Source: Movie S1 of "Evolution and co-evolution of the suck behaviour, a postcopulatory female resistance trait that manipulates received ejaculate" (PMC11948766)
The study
The authors film mating in 64 species of Macrostomum, small transparent free-living flatworms that are simultaneous hermaphrodites, and compare behaviour and reproductive anatomy across the genus. One behaviour of interest is the "suck", in which a worm places its pharynx over its own female genital opening; its function had not been observed directly.

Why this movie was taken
It is a detailed close-up of Macrostomum hamatum, chosen because field-collected specimens (Tvärminne, Finland) are unusually transparent. Untreated adult worms are in a small drop between two slides, under a compound microscope in transmitted light, with no stain or fluorescent marker. Worms are tracked by hand and the focus is adjusted constantly, so parts can leave the frame or blur. The clip opens on two worms already interlinked (t = 0 s); the paper calls the right one Orange and the left one Grey. Each has a seminal vesicle (stored sperm) connected to a stylet (male organ) and a female antrum (sperm-receiving organ). Ejaculate looks dark. Single panel; no printed clock or scale bar.

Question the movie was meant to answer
What do the two worms do, and can ejaculate be followed in their reproductive organs over time?

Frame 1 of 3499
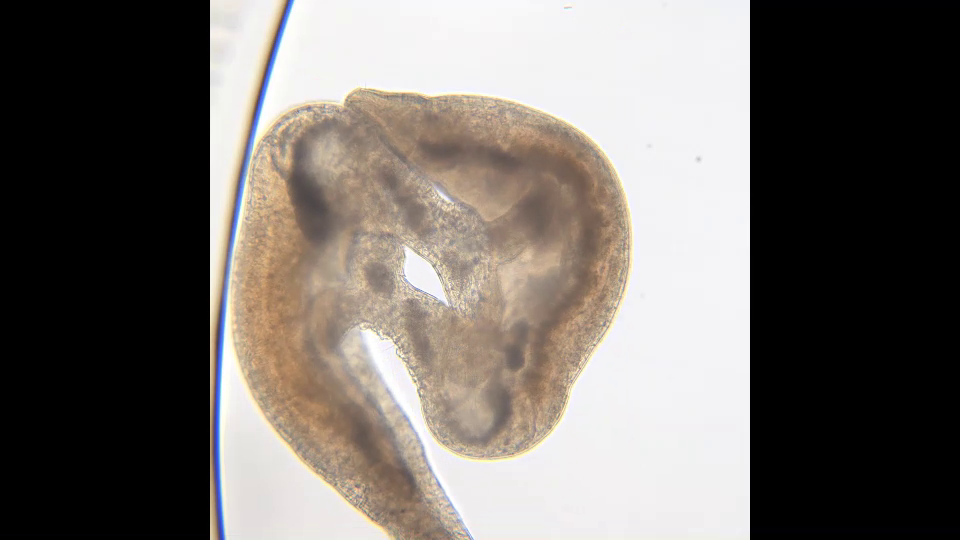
Macrostomum worms are simultaneous hermaphrodites, so both partners can give and receive sperm in one mating. Sperm made in the testes collects in the seminal vesicle, and muscular contraction can drive it with gland secretions through the hardened stylet into the partner's female antrum, where sperm may be kept for fertilization. Donor and recipient interests can differ after transfer. In other Macrostomum, worms often bend double after mating and suck at their own female opening, which has been proposed to remove ejaculate. Here the tissue is clear enough that dense, light-absorbing ejaculate might be followed from vesicle to antrum, and through any later suck.

At the start, Grey and Orange are already in copula: each bends sharply near its rear, and their tail regions cross and press together around a small gap, a posture that would let both stylets engage at once. The ragged tail margin probably bears adhesive papillae that help hold the grip. Dark crescents beside paler areas lie inside both rear bends, with smaller compact dark bodies nearby. Some probably belong to reproductive organs holding ejaculate, but gut or eggs could also look dark, so I would not assign them yet. Neither stylet insertion nor sperm transfer can be established from this frame.

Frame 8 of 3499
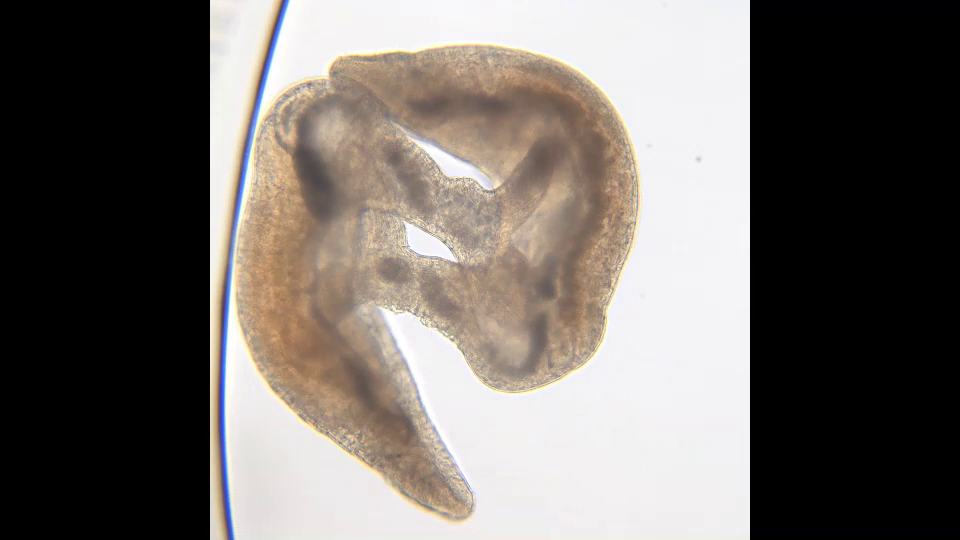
Grey and Orange keep their copulatory grip while their bodies pull and flex around it. Orange's rear bend draws up toward the shared tail region and becomes shorter and broader, flattening the small gap between the crossed tails. Orange's front half also lifts away from Grey's tail, opening a narrow cleft between them, yet the tails stay locked. Contact of the front halves is therefore not what holds the pair together. Longitudinal and circular muscles in the body wall probably drive this change by squeezing the soft, fluid-rich body, perhaps adjusting the alignment of the genital openings.

Grey draws its front half up as well, so its tapered free end comes into view; the pair slides a little within the drop, but Grey's front moves further than its rear bend, which points to shortening. The dark crescents keep their places beside the pale areas in both rear bends, which move with the bodies. I see no dark material passing between partners, so repositioning without visible transfer is the safest reading.

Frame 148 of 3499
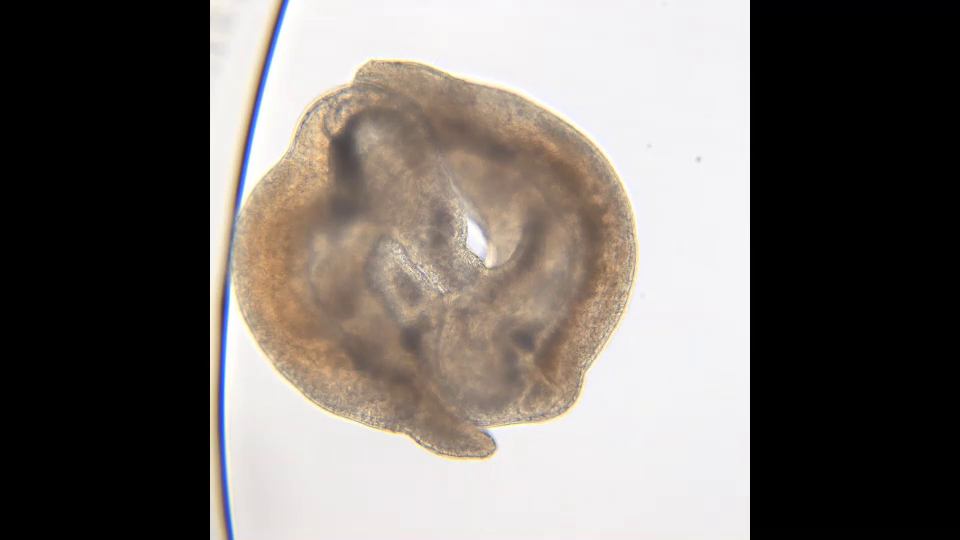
Grey and Orange briefly loosen their embrace and then wind tightly around each other, while the tail grip holds throughout. Grey's front half first straightens away from the pair as Orange's lifts off Grey's rear bend. Orange then closes again, and Grey swings in quickly to overlap Orange's rear bend. The worms stay coiled in this compact disc for the rest of the interval, the spaces between them narrowing only slowly. This supports the earlier view that the tails, not the front halves, secure the pair. Body-wall muscle shortening on the inner side of each bend probably drives the coiling, which may brace the tails and press the genital regions together.

A compact dark spot becomes distinct where Grey's front half meets Orange's tail region, and then stays put. It appears as the bodies overlap, so stacked tissue or a focus change could explain it. The crescent in Grey's rear bend remains dark, and I see no ejaculate crossing between partners.

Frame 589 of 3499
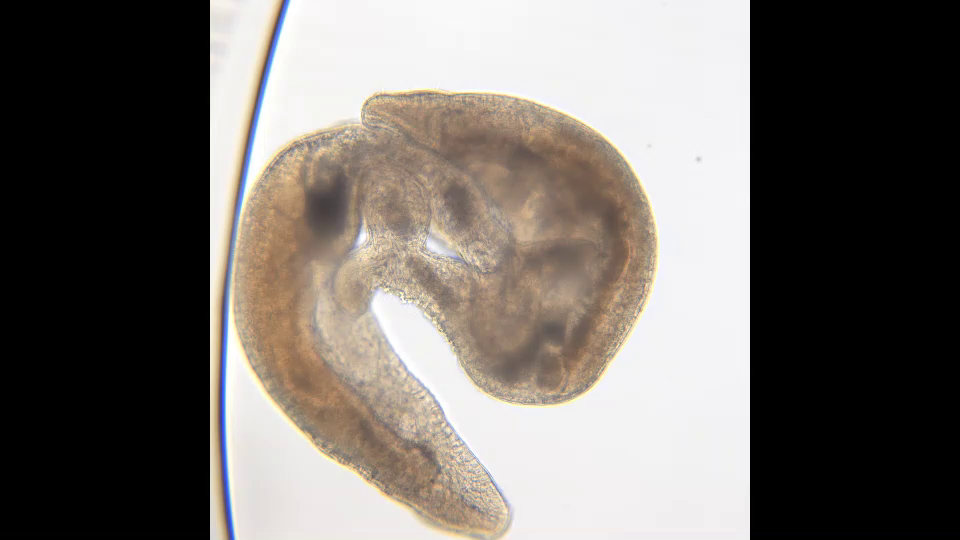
Grey releases its coil without ending copulation. Its front half swings rapidly off Orange, stays extended, then slowly curls partway back. About midway through, Orange also lifts its own front tip off Grey's rear bend, then soon lays it back down. The interlocked tails hold throughout, so the coiling is separate from the grip. Relaxation of the muscles along Grey's inner, probably ventral, side could straighten it. Late on, a second small gap appears beside Grey's rear bend, hinting at local slackening or realignment.

The dark strip in Grey's rear bend gathers into a compact, dense oval early on and remains there. Ejaculate packed into a contracting or filling female antrum would look like this, but rotation or refocusing could shorten the profile too. A paler oval persists in each tail. Since the seminal vesicle lies behind the antrum in other Macrostomum, these ovals are plausible vesicles. Neither clearly empties, so transfer remains unproven.

The dark spot noted earlier disappears as Grey slides off Orange, so it was probably overlapping tissue rather than ejaculate moving between partners.

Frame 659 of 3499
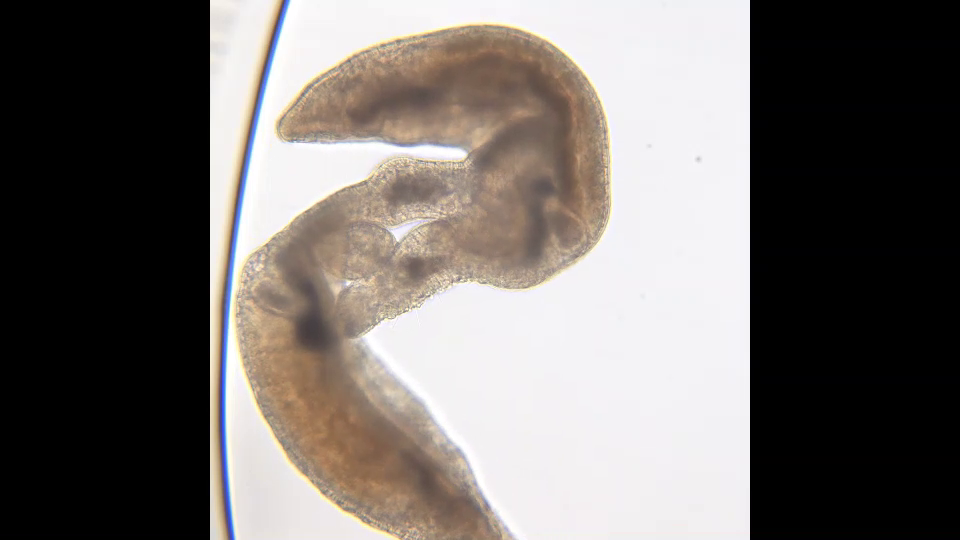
Orange now slackens its embrace too, so the pair is held only by the tails. Its front half gradually lifts off Grey's rear, opening a wide cleft, while Grey stretches further and its head leaves view. Each tail still reaches the partner's rear bend, an arrangement suited to reciprocal transfer. Both worms probably relax their inner body-wall muscles, with shared tension drawing the joined region straighter.

The unfolding exposes matching anatomy: each rear bend holds a dark band beside a paler oval, which favours the same organ in both worms, plausibly the antrum and its contents. Grey's dense oval draws out again into a dark core with a fainter extension toward its rear, weakening my reading of a lasting contraction or filling. Orange's tail also contains a dark streak that shortens into a compact spot. If this is its seminal vesicle, contraction or partial emptying is possible, but the turning tail could shorten it as well. No ejaculate visibly crosses.

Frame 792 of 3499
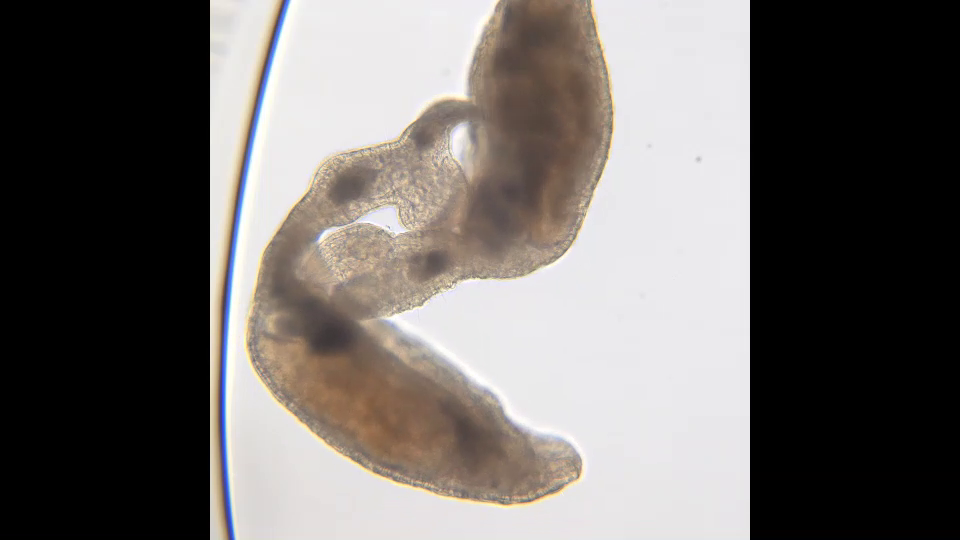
Orange straightens out of its rear bend and its head leaves view, while Grey draws its own front end back into view by shortening and bending. The pair stays joined through the tails, now under less compression: the gap between them widens late in the interval. Orange's unfolding also uncovers the end of Grey's tail, which hooks against Orange's flank, briefly straightens, then hooks again. Tail muscles are therefore actively adjusting the hold, probably together with adhesive glands.

Grey's tail carries a dark oval that becomes shorter and denser, and Orange's tail has a similar compact dark body. Because ejaculate looks dark, these matched bodies are better candidates for the seminal vesicles than the pale ovals I proposed earlier. Muscle squeezing around stored sperm could compact Grey's oval, but turning of the tail could too, and neither body clearly empties. Grey's dense mass in its rear bend persists; Orange's band blurs as its body turns, so its contents cannot be compared. Transfer remains unseen.

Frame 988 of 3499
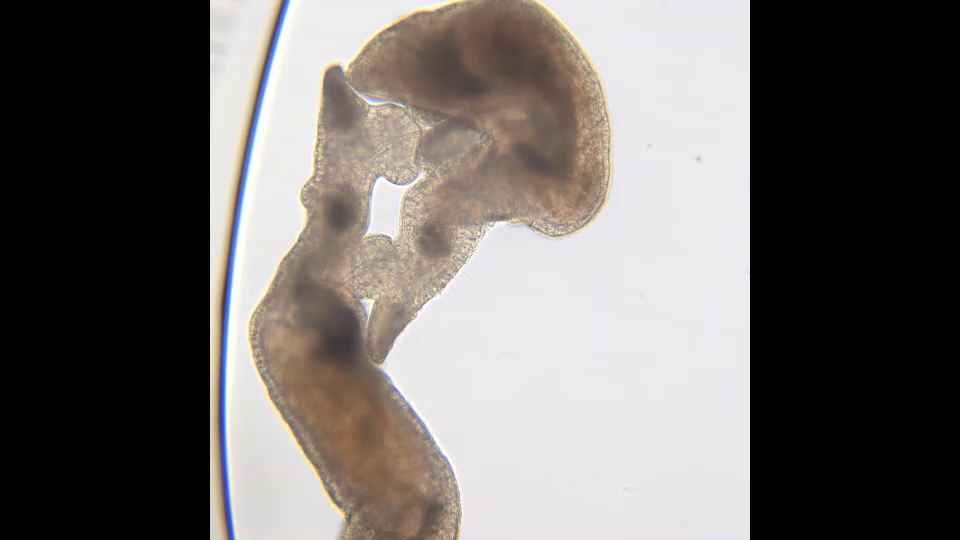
Orange recoils quickly around the joined tails, its front end overlapping Grey's tail, then slowly slides off it. Grey extends and flattens its own front half, then swings it away, while the genital regions stay coupled. Body-wall muscles can therefore move the front halves without breaking copula.

The tails now show a matched pattern: a dark oval, a pale lobe bulging into the partner's rear bend, and a tip that narrows late on, probably as the tail plate folds. The pale lobes, not just the tail tips, appear to anchor the pair, meeting again on both sides of the gap as it first narrows, then widens. Fine lines in Grey's lobe point toward a pale, dark-rimmed oval in Orange, plausibly its antrum. They could be stylet, muscle or gland ducts, so insertion is likely but unproven.

Both dark ovals persist, supporting seminal vesicles. Orange's becomes paler and streaked, consistent with partial emptying but also with rotation or focus. Grey's dense mass remains, without visible transfer.

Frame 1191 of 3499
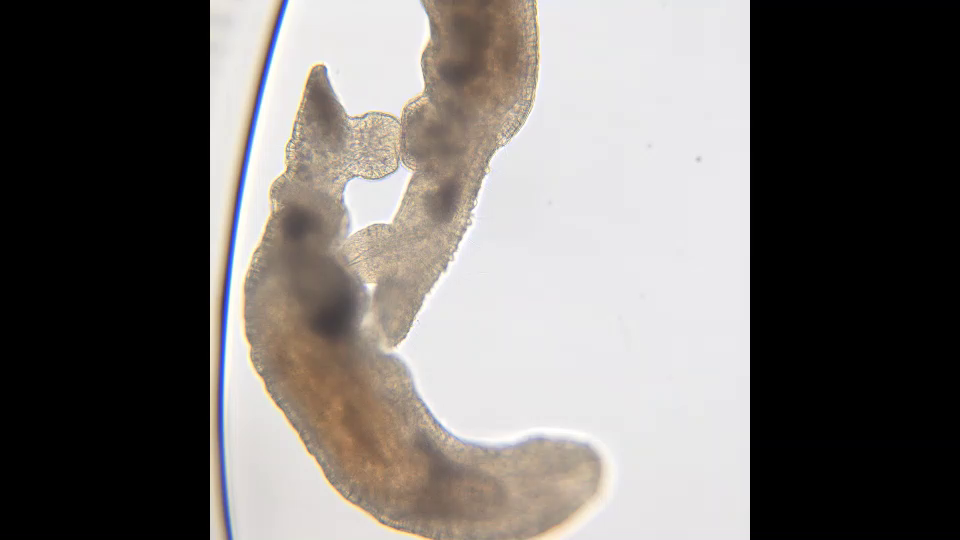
Grey and Orange stay coupled while their front halves keep moving. Orange unfolds, briefly bends back over Grey's tail, then straightens again. Grey shortens, curls, extends, folds tightly and reaches out once more. Its folding happens during copula and well away from its genital region, so it is not evidence of a suck. The gap between the tails nearly closes, reopens and finally widens, yet each pale lobe still meets the partner. Grey's lobe ends as a rounded knob on a narrow neck pressed against a bulge on Orange, strengthening the view that the lobes carry the hold, perhaps by suction, adhesion or an inserted stylet.

The pale oval in Orange, plausibly its antrum, gives way early to patchy darker material that persists behind this contact. Ejaculate arriving from Grey could produce this, but Orange's rotation and overlapping tissue could too. Orange's candidate vesicle becomes dense again before blurring slightly, weakening my partial-emptying reading. Grey's dark oval and dense mass persist, so transfer remains unproven.

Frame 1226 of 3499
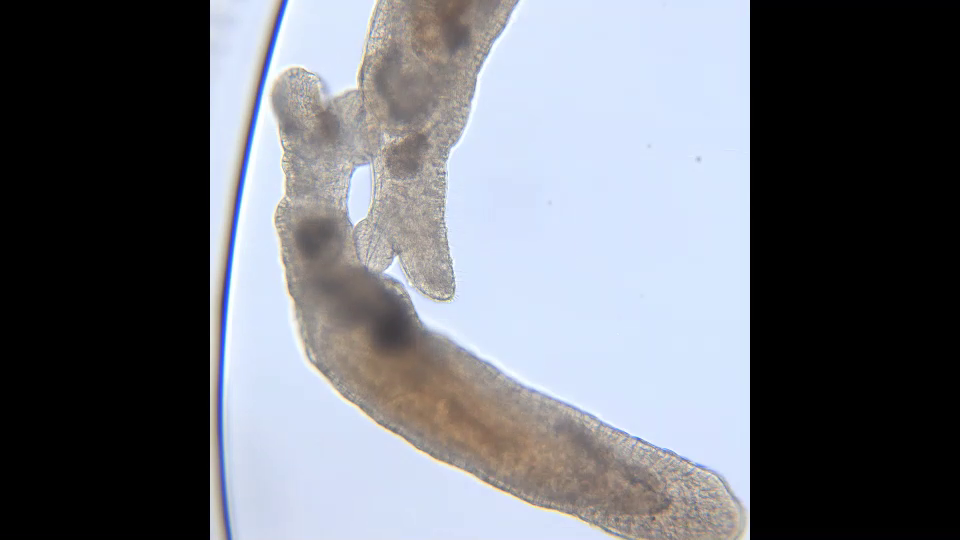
Grey and Orange realign their coupled tails without letting go. Grey uncurls its front half quickly at first, then keeps reaching outward, probably by relaxing muscle on the inner side of its bend. Late on, both tails change abruptly: Orange's swings nearly parallel to Grey's, narrowing the gap, and its tip comes free of Grey's flank, bearing fine bristles. Grey's pointed tip unfolds into a blunt end. The tips are therefore expendable, while both lobes stay engaged, which strengthens the lobe-anchor reading. Fine lines in Orange's lobe now converge toward Grey's body, mirroring those in Grey's lobe; their fan-like arrangement suits muscle fibres or gland ducts better than a single stylet.

As Orange turns, the patchy darker area behind Grey's lobe resolves into a rimmed, greyish oval, so the earlier darkening was probably at least partly rotation or focus, although some ejaculate could be inside. Orange's candidate vesicle now looks broader, with no clear emptying. Grey's dense mass persists, and no material visibly crosses.

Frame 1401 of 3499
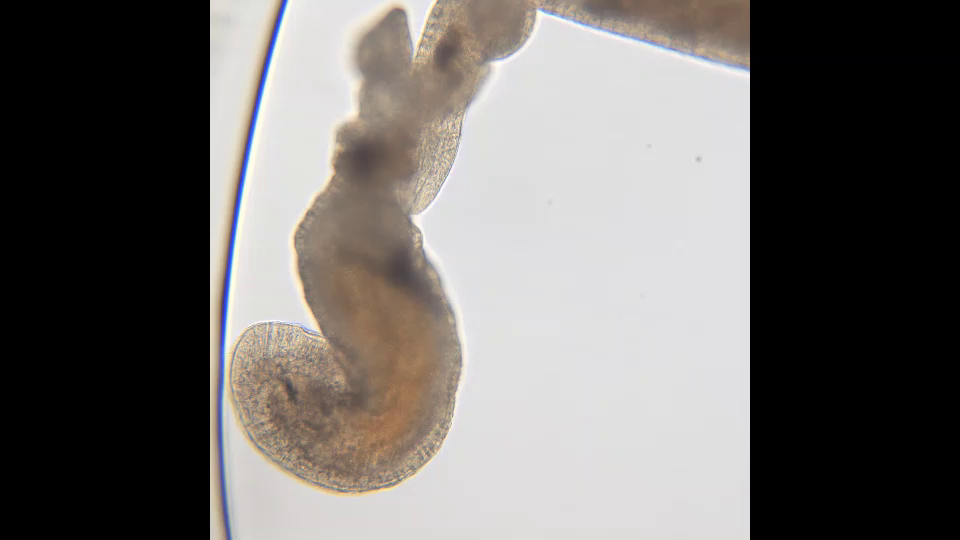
Grey and Orange pull their tails into closer overlap while staying coupled. The gap between the tails closes early, and Orange's tail plate turns edge-on, leaving a narrow profile still tapering to the bulge on Grey's rear. This contact outlasts vigorous movement: Grey shortens and doubles its front half back, its head tip emerging beside its body, then swings outward, extends, and curls the opposite way. Orange's bent front region also comes into view. Body-wall muscles on either side probably contract in turn, so my earlier assumption that Grey's inner bend is ventral is unreliable, especially if the body twists.

A dark slit in Grey's front half is plausibly its pharynx or mouth. It lies far from the coupled genital region when visible, and the earlier doubling-back shows no pharynx over the female opening, so there is no evidence of a suck.

Grey's dense mass persists and looks more drawn out at the end as its body bends. Orange's candidate vesicle elongates without clearly emptying. The overlapping tails now obscure the contact, so transfer remains unproven.

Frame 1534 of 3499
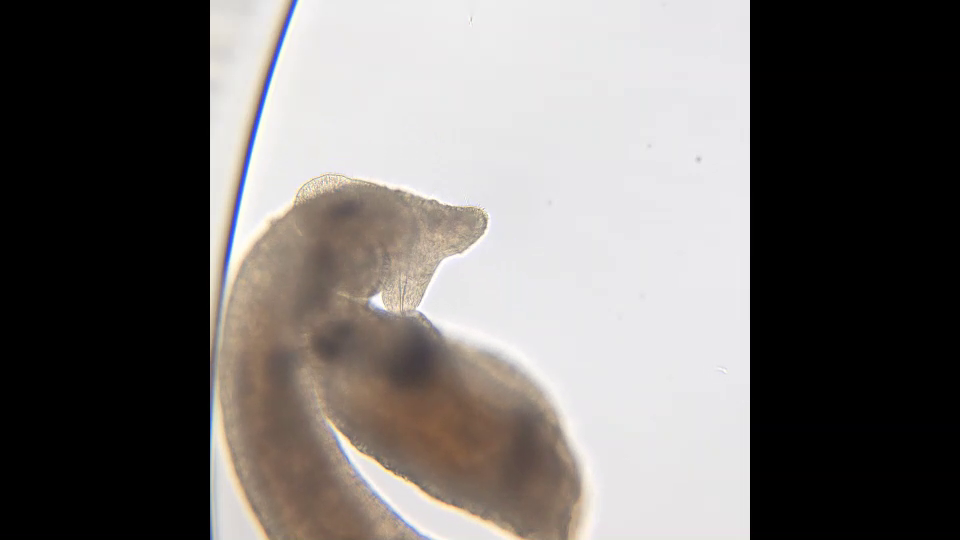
Orange folds back into the embrace and the pair returns to a tight, side-by-side coil without uncoupling. Orange quickly arches over the joined tails, bringing its front half along Grey; Grey keeps its curl at first, then rapidly uncurls until the two bodies lie nearly parallel. This is re-coiling during copula, not a suck.

The new angle separates the organs in both worms. In Grey, a dark band crosses the rear of the gut, a paler rounded chamber lies behind it, and the compact candidate vesicle comes next toward the tail. The dense mass I have followed is therefore mainly this band, which may include eggs or gut, and the chamber is the better antrum candidate. Orange shows a dark-rimmed oval with a paler centre ahead of its dark candidate vesicle, and as it folds this region bulges toward Grey's rounded lobe, as expected if the lobe meets the antrum.

Orange's tail tip projects free, bearing fine bristles, while its separate lobe narrows onto Grey's surface near the band and chamber. Closely spaced, straight lines run down that lobe to the contact, reviving the stylet possibility I had downplayed, although muscle could look similar. Both candidate vesicles stay dark, and transfer is still not seen.

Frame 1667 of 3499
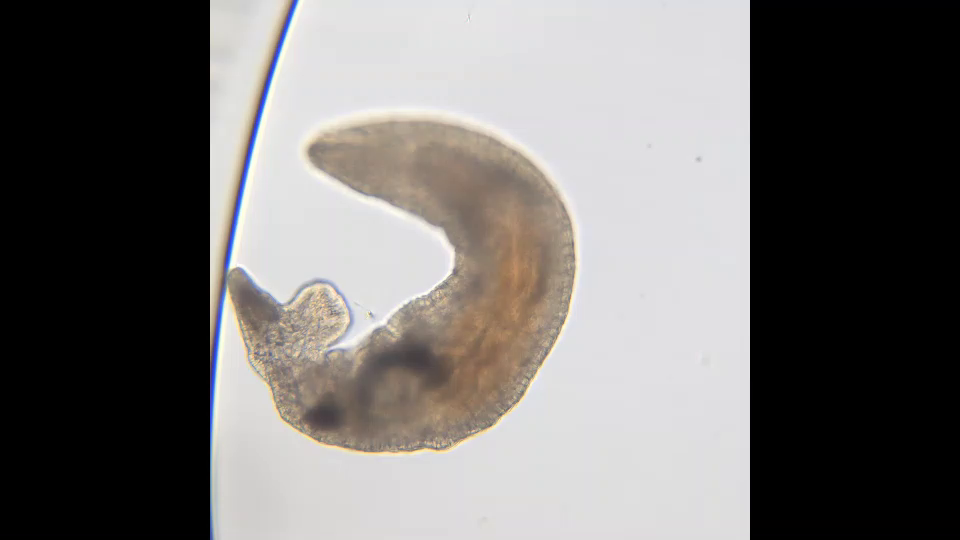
Copulation ends here: Grey and Orange uncouple early and quickly. Orange's lobe draws off Grey's surface, with fine straight lines still running to its tip, then the worms slide apart, and Orange crawls out of view while Grey stays, its tail at the drop margin. Each lobe remains a rounded projection after release, so it is a real genital structure rather than tissue stretched by the grip. Grey's surface beside the dense band stays raised briefly, then flattens, consistent with a female opening the partner had engaged.

Grey then curls its front half toward the lobe-bearing, presumably ventral side, and opens into a wide C. This could be preparation for a suck, but its pharynx does not cover the female opening.

As Grey turns into focus, the dark material proves to arch from the gut's rear around the paler chamber. It persists without Orange, so it belongs to Grey; the part around the chamber is plausibly ejaculate in the antrum, though a thick wall or eggs would look similar. The separate dark body toward the tail still fits the seminal vesicle. A fine tuft near Grey's ventral surface could be protruding sperm or debris.

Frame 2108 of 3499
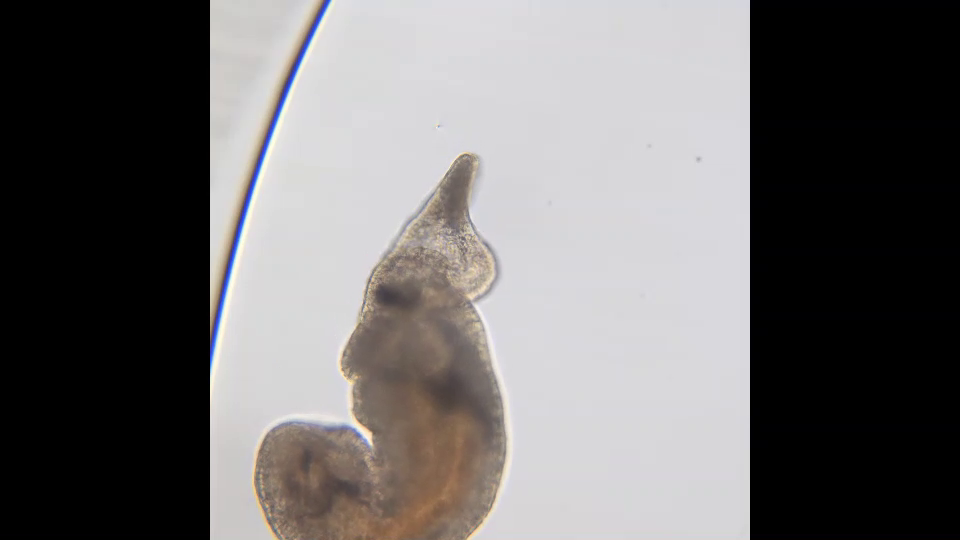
Grey, now alone, flexes vigorously after copulation but does not yet suck. It first straightens, so the preparatory-looking curl was not a direct lead-in, then bends its front half away from the lobe, next toward it, and finally doubles tightly on the opposite side. There the flank wrinkles as body-wall muscle shortens. The dark, branched pharynx-like structure in the folded front half lies well short of the presumed antrum. Bending to both sides suggests twisting or lateral flexion, so the lobe alone does not reliably mark Grey's ventral side here.

The straightened body gives a clear view of Grey's organs in sequence: a dark band across the rear of the gut, a round chamber with a thick dark rim and, at first, a small darker core, and then a compact dark body nearer the tail, probably the seminal vesicle. The chamber fits the antrum; its core could be received ejaculate and its rim ejaculate or thick epithelium, while developing eggs could account for the band. All persist, with shape changes that follow body bending, so none clearly empties.

The fine tuft no longer adheres to Grey, so debris is now likelier than sperm protruding from the opening. The lobe persists, folding with the flexible tail.

